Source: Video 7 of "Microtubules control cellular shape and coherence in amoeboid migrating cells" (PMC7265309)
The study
The authors film mouse dendritic cells crawling towards the chemokine CCL19 in simple and complex confined spaces, and test what microtubules and the microtubule-associated RhoA activator Lfc (the mouse homologue of GEF-H1) do in cell shape and movement.

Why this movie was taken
To map where Lfc is in living, moving cells. Cells express Lfc-GFP and EB3-mCherry, a marker of growing microtubule plus ends. No drug treatment is stated. The first part shows cells confined under agarose; the last part shows a cell in an array of pillars (red circles outline the pillars). Panels from left to right: Lfc-GFP, EB3-mCherry, merged. Under agarose the single channels are inverted grey (dark is signal) and the merge is green for Lfc and red for EB3; in the pillar part, single channels are in colour scales and the merge includes a grey transmitted-light-like background. Spinning-disk microscopy, one image every 2 s; clock in min:s, which may restart between parts. Scale bar 10 µm. Coloured arrowheads are the authors' marks.

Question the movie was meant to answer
Where is Lfc in a migrating cell, and does its distribution change as the cell changes shape?

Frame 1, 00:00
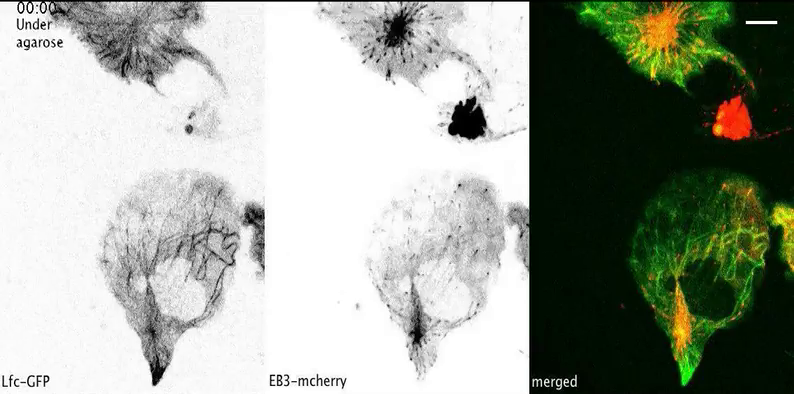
The lower dendritic cell is already polarised under the agarose, with a broad, thin sheet at one end and a tapered tail at the other, so it is probably crawling with the sheet in front, though a single frame cannot show motion. Its microtubules fan out from an organising centre, where EB3 is densest; the centre sits at the base of the tail, behind a rounded area free of both markers that is probably the nucleus. Scattered EB3 spots mark plus ends growing toward the front and the sides.

Lfc labels long filaments that arch past the nucleus and reach into the sheet, as expected for a microtubule-bound protein. It is also concentrated at the extreme tail tip, beyond the EB3-rich centre, where EB3 is weak. Lfc there may therefore not be simply following growing ends.

In other work, microtubule binding holds GEF-H1/Lfc inactive, and its release activates RhoA and myosin-driven contraction. A rear pool would be well placed to retract the tail, but Lfc-GFP reports location, not activity.

The upper cell's microtubules instead radiate from a central hub, with Lfc along them. The movie can now test whether the Lfc pool moves as cells change shape.

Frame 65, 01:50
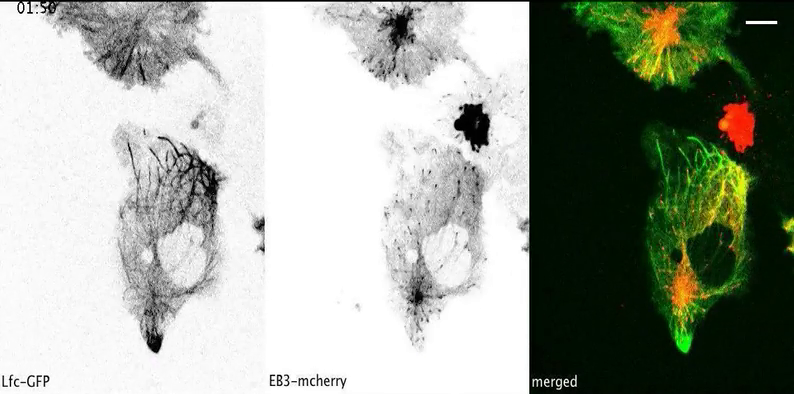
The lower dendritic cell is crawling sheet-first, confirming the earlier guess: front and tail tip both advance roughly 10 µm or more, while the cell narrows and its organising centre keeps its place behind the nucleus. The front also changes course. A lobe spreads beside the bright neighbouring body by about 00:58, then withdraws from 01:08 onward as the opposite corner of the front extends.

Lfc filaments reach into that lobe (orange arrowhead) and, as it withdraws, become thick, curved and crowded along its edge. EB3 marks growing tips there over a diffuse haze several times stronger than in the opposite half of the front, so this lobe may be thicker than the rest of the sheet. The haze hardly changes as the Lfc brightens, so thickness alone does not explain the crowding. Retraction may be pressing microtubules together, or more Lfc may be binding them; total signal cannot separate these. Lfc evidently decorates microtubule lengths rather than just growing ends.

The tail pool stays at the tip throughout (purple arrowhead), still poor in EB3, and travels with the retracting rear. Local RhoA activation there would suit rear contraction, but activity is not shown. The upper cell hardly moves and keeps its radial array.

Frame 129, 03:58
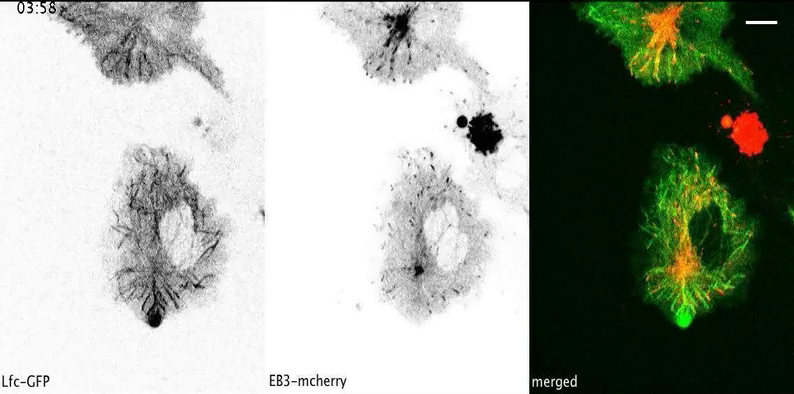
The lower dendritic cell has stopped advancing at its front and is compacting. Its rear keeps coming forward about 8 µm, carrying the organising centre with it, while the leading corner holds until about 02:30 and then withdraws several micrometres. The tapered rear meanwhile broadens into thin margins on both flanks, so the cell becomes more oval and less clearly polarised, possibly as it prepares to choose a new direction.

Microtubules are remodelled with the shape. The crowded Lfc bundle at the withdrawn lobe loosens by about 02:54, so it was transient; because the front is still pulling back, retraction alone does not explain crowding. Shorter Lfc-decorated filaments now splay from the organising centre into the new flanks, with scattered EB3 tips showing growth there.

The tail pool persists at the shrinking tip, where Lfc filaments converge and EB3 remains sparse. Continued rear retraction without frontal advance fits local contractility, but RhoA activity is still unmeasured. The upper cell keeps its radial array.

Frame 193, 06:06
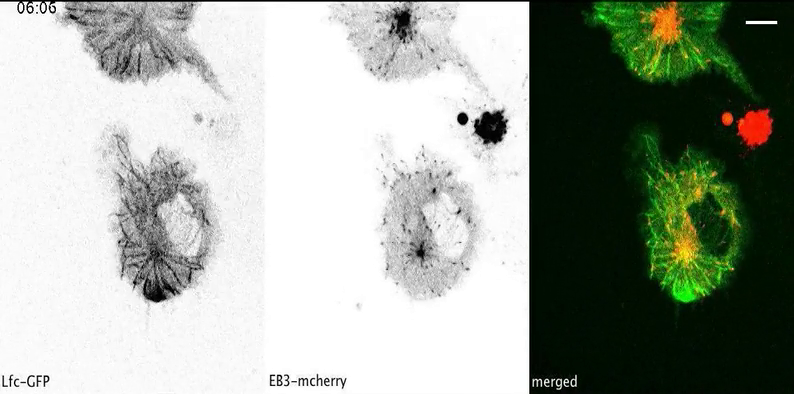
The lower dendritic cell keeps drawing its rear forward, steadily by about 8 µm, and starts a new protrusion. The nucleus-side flank also withdraws, so the body becomes compact while most of the front holds its place. One front corner, opposite the nucleus side, begins to project around 05:02 and extends mainly after 05:44 as a narrow, faint lobe. This is probably an exploratory protrusion; whether it becomes the new front is not yet clear.

A few long Lfc-decorated filaments enter the lobe, where EB3 tips are scarce. Microtubules therefore reach the protrusion, but this does not show that they started it.

The tail Lfc pool changes shape, from a compact knob to a broader cap, as the tip blunts and thick Lfc filaments fan into it from the now more symmetrical aster. Lfc remains rear-enriched even without a tapered tail, and faint threads trailing behind by 05:44 are probably retraction fibres. This fits rear contractility, still unmeasured here. The upper cell stays put.

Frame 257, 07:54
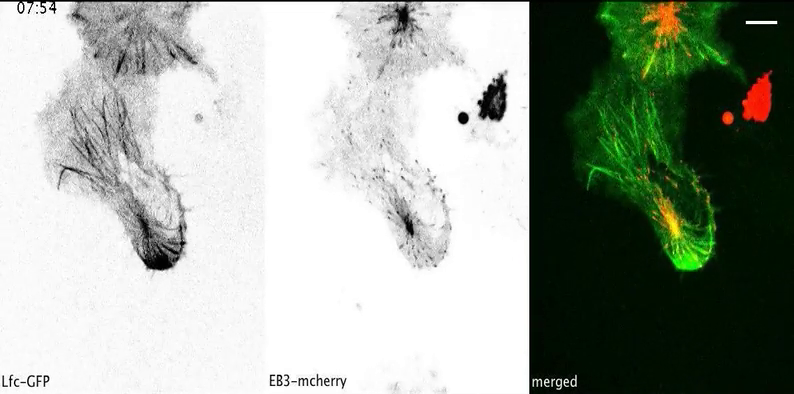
The lower dendritic cell has committed to the new direction: the exploratory lobe becomes its leading sheet. The lobe broadens from about 06:20 and reaches the upper cell's margin around 07:10, though contact and overlap cannot be distinguished. The old front beside it withdraws, and the nucleus-side body narrows and elongates toward the new sheet.

The thin sheet expands first, with few filaments, and Lfc-decorated microtubules fill it later, fanning forward but stopping short of much of its margin (black and white arrowheads). Protrusion here therefore probably depends on actin, with microtubules following. EB3 tips scattered in the fan show that some of these microtubules are growing, and the EB3-rich centre stretches along the new axis, now lying alongside the rear half of the nucleus rather than behind it.

The Lfc cap stays at the rear, with no comparable front pool, so repolarisation happened without relocating it. The rear advances about 10 µm, mostly after 06:28, once the sheet was already spreading. This is consistent with contraction pulling the body after the new front, but adhesion release could contribute.

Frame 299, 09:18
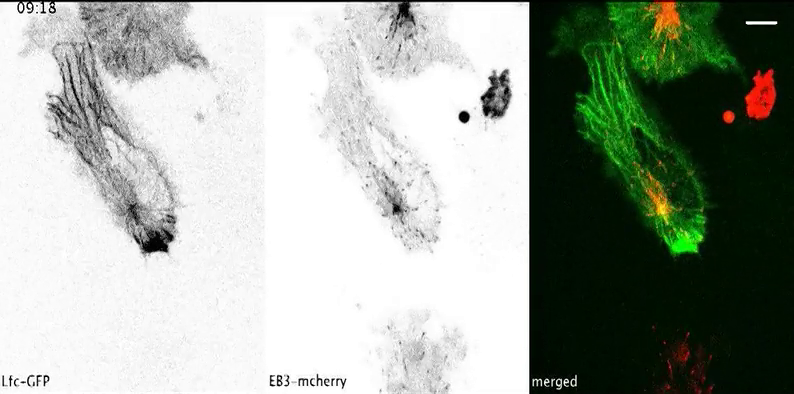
The lower dendritic cell is focusing its broad new front into a single narrow one and slipping past the upper cell. The sheet's flank on the nucleus side withdraws about 15 µm, mostly by 08:50, while a thin lobe advances along the upper cell's margin.

Lfc-decorated microtubules change from an open fan to a nearly parallel array that now reaches much closer to the edges. On the opposite flank their ends hook and crowd as the edge draws in, and one filament loops back at the front. This again suggests that microtubules are bent by a moving or resisting edge. EB3 tips remain sparse among them.

The organising centre advances about 5 µm, most of it by 08:50, and the rear follows by 5–6 µm, steadily through the whole interval. The Lfc cap stays at the tip, now compact and square-ended, so narrowing the front did not draw it forward.

The upper cell's Lfc filaments become less distinct although its EB3 aster persists; a focus shift could explain this. A cell entering behind shows EB3 but no visible Lfc-GFP, arguing against EB3 signal leaking into the Lfc channel.

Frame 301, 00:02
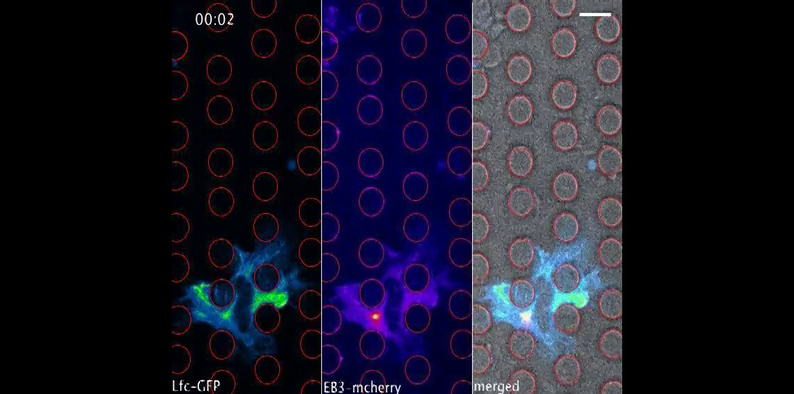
The movie has moved to a different dendritic cell, now in a pillar array with the clock restarted, so nothing here continues from the crawling cell. This cell has no single front and tail: it wraps around several pillars and sends arms into at least four gaps, spanning roughly 35 µm. Such branching probably lets it sample competing paths, and it must eventually withdraw the losing arms to stay in one piece.

EB3 is densest at one spot beside a pillar, probably the organising centre. The elongated area next to it, free of both markers, is probably the nucleus, though a gap between arms could look similar.

Lfc is strongest in two places on opposite sides of the cell: an arm passing between two pillars to a rounded end, and part of the arm on the organising-centre side. EB3 is not matchingly enriched there, so Lfc again does not simply follow growing ends. The arms show no clear movement over these 2 s, so whether the Lfc-rich ones are retracting remains to be tested.

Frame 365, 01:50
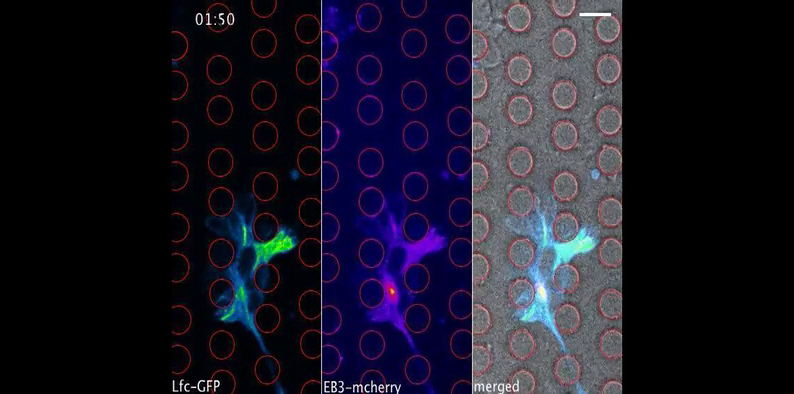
The dendritic cell is exploring several paths and withdrawing arms, and its Lfc-rich arm is indeed one of them: by 00:24 it has shrunk to a small Lfc-bright knob. A neighbouring arm meanwhile grows roughly 30 µm through the pillars by 01:08 and forks around one. Its long prong collapses from about 01:14; the side prong, which reaches the edge of view, is drawn back into a compact stump by 01:50.

Lfc first decorates separate filaments in the growing arm, then becomes brightest near its tip at 01:02 (orange arrowhead), before net shortening is evident, and fills the stump at 01:50. EB3 shows no comparable peak there. The arm's spread margins are already folding in from about 00:58, however, and its total Lfc signal stays level until about 01:14, so crowding into a slimmer arm could explain much of the early rise. Local Lfc release could still drive contraction, but RhoA activity is unmeasured.

The opposite arm extends beyond view, loses a side branch and thins to an Lfc-poor thread that still runs out of view, so its far end cannot be judged.

The organising centre advances about 9 µm. The marker-free body, at first alongside it, slips past and sits mostly ahead of it by 01:50, as a nucleus entering the next gap would. A faint new lobe, entered by an Lfc-decorated filament, opens there beside the stump.

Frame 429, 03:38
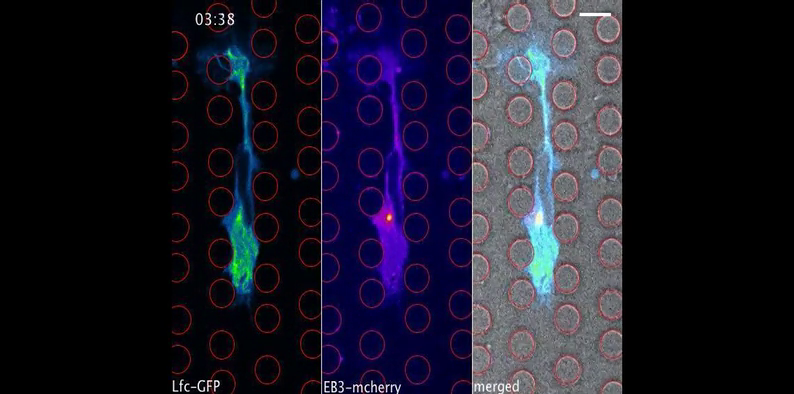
The dendritic cell resolves its branching into a single axis: the faint lobe beside the stump becomes the front and advances about 50 µm, fastest between about 02:32 and 02:54. The Lfc-bright stump is absorbed by 02:12, a smaller rear spike follows by 02:54, and the long tail is withdrawn last.

The tail's far end is drawn into view from about 01:56 and proves to be Lfc-rich, although the thread leading to it was not. By 02:54 it has shortened to an Lfc-bright knob (purple arrowhead at 03:18) where EB3 is weak, and by 03:38 it has merged into a broad, Lfc-rich rear. This fits contraction of losing arms, though RhoA activity is unmeasured.

Lfc-decorated bundles also brighten the advancing front near 02:54, so enrichment alone does not mark retraction. They later thin as the front splays around a pillar.

The marker-free body travels with the cell and elongates between pillars, strengthening its identification as the nucleus. The organising centre follows at its rear, moving about 23 µm and speeding up late as the tail comes in.

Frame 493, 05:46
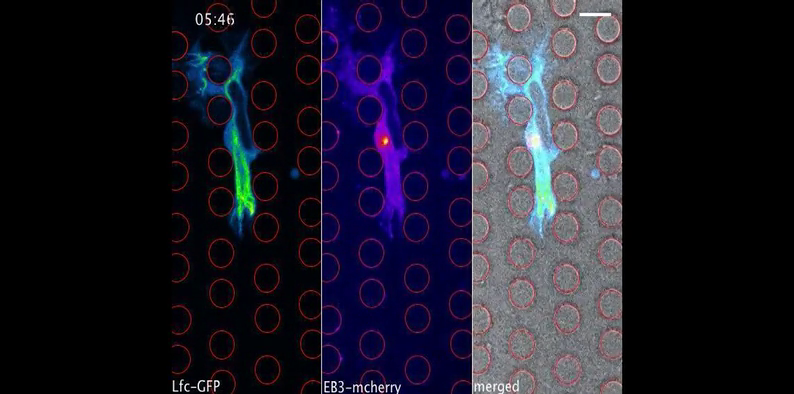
The dendritic cell hauls its body toward the front while testing a side path, then abandoning it. The rear advances about 20 µm by 04:42 and slows thereafter, leaving thin spikes, probably retraction fibres. Lfc filaments thicken and converge there, while EB3 remains concentrated at the organising centre.

A side arm opens beside that centre at 04:20, extends around a pillar with separate Lfc filaments by 04:42, then becomes a compact, Lfc-rich hook at 05:04 and a small, Lfc-poor nub by 05:46. Lfc begins to rise from about 04:36, while the arm is still spreading, so here enrichment precedes collapse. EB3 rises too, but less, so thickening contributes, and RhoA activity remains unmeasured.

The nucleus is drawn into both paths. It advances until about 04:20, then bends around the pillar: its front stays in the main path while its rear half pushes into the side arm, most deeply around 04:50–05:04. As the arm collapses this half slides back out, and by 05:46 the nucleus is long and straight in the main path. The organising centre leans only about 2 µm toward the arm and never enters it. The collapsing arm may squeeze the nucleus out, or forward tension may pull it.

The front gains roughly 10 µm by 04:00, draws back by 05:24, and forks around a pillar. Lfc-decorated filaments enter its new side lobe by 05:46, so path choice has begun again.

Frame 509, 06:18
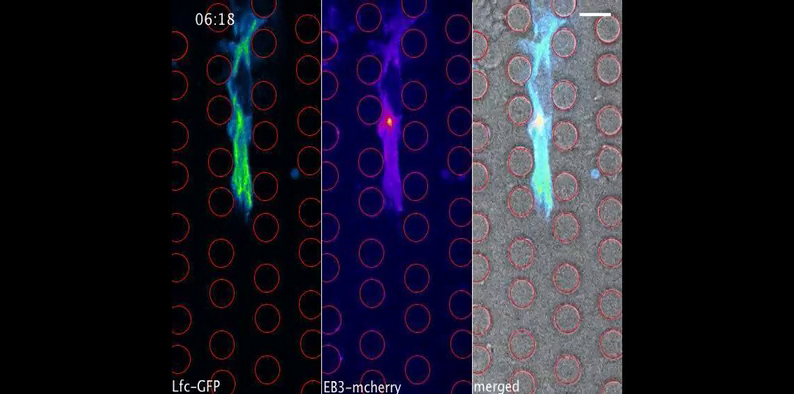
The dendritic cell settles its new fork by withdrawing the side lobe and extending the other branch beyond view, by about 10 µm or more. Lfc already gathers toward the lobe's outer edge by 05:50, when the lobe's total Lfc signal peaks although its area has barely fallen. The lobe then shrinks to an Lfc-bright crescent by 06:02, a short hook by 06:08 and little more than a nub by 06:12, and is gone by 06:18. EB3 never peaks there. Enrichment thus begins before collapse, and shrinkage alone does not explain its start; crowding probably adds to the later brightening. Local RhoA-driven contraction would fit, but is not shown.

The nucleus, whose front end begins at the fork, shortens and widens there until about 06:10. Its front then moves several micrometres into the surviving branch as its back is drawn forward. The organising centre barely moves until 06:02, then advances most of its roughly 6 µm, still short of the fork. Its passage beyond the branch was therefore not needed to choose this path.

The rear advances only a few micrometres as its clustered Lfc bundles become more parallel. Lfc also brightens where filaments gather in the surviving front, so enrichment alone still does not predict withdrawal.

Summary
Migrating dendritic cells extend exploratory lobes, keep one and withdraw the rest, while Lfc-decorated microtubules from an organising centre span the cell. Under agarose, the lower cell crawled sheet-first (00:00–01:50), stalled and compacted (to 03:58), then extended a new lobe from about 05:02. That lobe became the leading sheet by 07:54, with Lfc filaments filling it after it had spread, and narrowed to a single front by 09:18. The Lfc-rich rear tip travelled roughly 40 µm in all, reshaping from tapered tail to cap.

Among pillars (clock restarted), another cell began with at least four arms. It withdrew several, some as Lfc-bright stumps, and resolved into one axis by 03:38. It then abandoned a side arm that part of its nucleus had entered (04:20–05:46) and one branch of a fork (05:46–06:18). GEF-H1/Lfc bound to microtubules is held inactive in other work (PMC7399486); local release could drive RhoA-dependent contraction of rears and losing arms, but neither activity nor contractile force was measured.

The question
Partly answered. Localisation is clear: Lfc decorates microtubule lengths, including stretches with few EB3 tips, and is enriched at the rear beyond the EB3-rich centre (00:00, 06:06, 09:18). Its distribution does change with shape: the rear pool persists through turning but changes form, and filaments fill the new front late (07:54). Among pillars, Lfc concentrates in several arms around withdrawal and at the contracted rear (03:38). In the side arm and the fork lobe the rise begins before the area shrinks (04:36–05:04, 05:46–05:50), but in the first long arm total Lfc stays level as the arm slims (00:58–01:14), so crowding may explain it. The rule is not exclusive, because advancing fronts also brighten (02:54, 06:18). In the paper's companion myosin movie the Lfc+/+ cell gathers myosin at its rear while the Lfc−/− cell gathers it nearer the front, so the rear Lfc pool sits where Lfc matters for myosin. Total fluorescence here cannot separate recruitment from bundling, thickness or release from microtubules, and few cells were shown.

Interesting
1. The nucleus probes gaps before the organising centre commits. In the pillar cell it slips past the centre (by 01:50), bends with its rear half in a losing arm, and is recovered into the main path (04:20–05:46). In the crawling cell the centre lies behind the nucleus early but alongside its rear half after the turn. Other work describes leukocytes using a forward nucleus as a gauge, though dendritic cells can reverse the order in dense surroundings (PMC12307229). I am confident of the bending, provided the marker-free body is the nucleus, but not of what selects the path. A DNA dye with a RhoA sensor would show whether arm contraction or forward pull frees the nucleus.

2. The rear Lfc cap holds few EB3 tips, so it may contain stable microtubules or Lfc not bound to microtubules. The paper's EMTB movie shows separate microtubules at a retracting rear rather than a solid cap, which leans toward some unbound Lfc, although the imaging differs. The mismatch is clear; its cause is uncertain. A tubulin label, photobleaching recovery and a microtubule-binding-deficient Lfc would distinguish these.

3. Lfc filaments hook or crowd at some withdrawing edges (01:50, 09:18), but loosened at one still retracting (02:54). Edge compression may bend them, or bundling may alter Lfc binding. EMTB-labelled microtubules also hook near cell edges in the companion movie, so bending does not require added Lfc. I am moderately sure of the pattern. Imaging tubulin, Lfc and a RhoA sensor together, with local myosin inhibition, would test this.

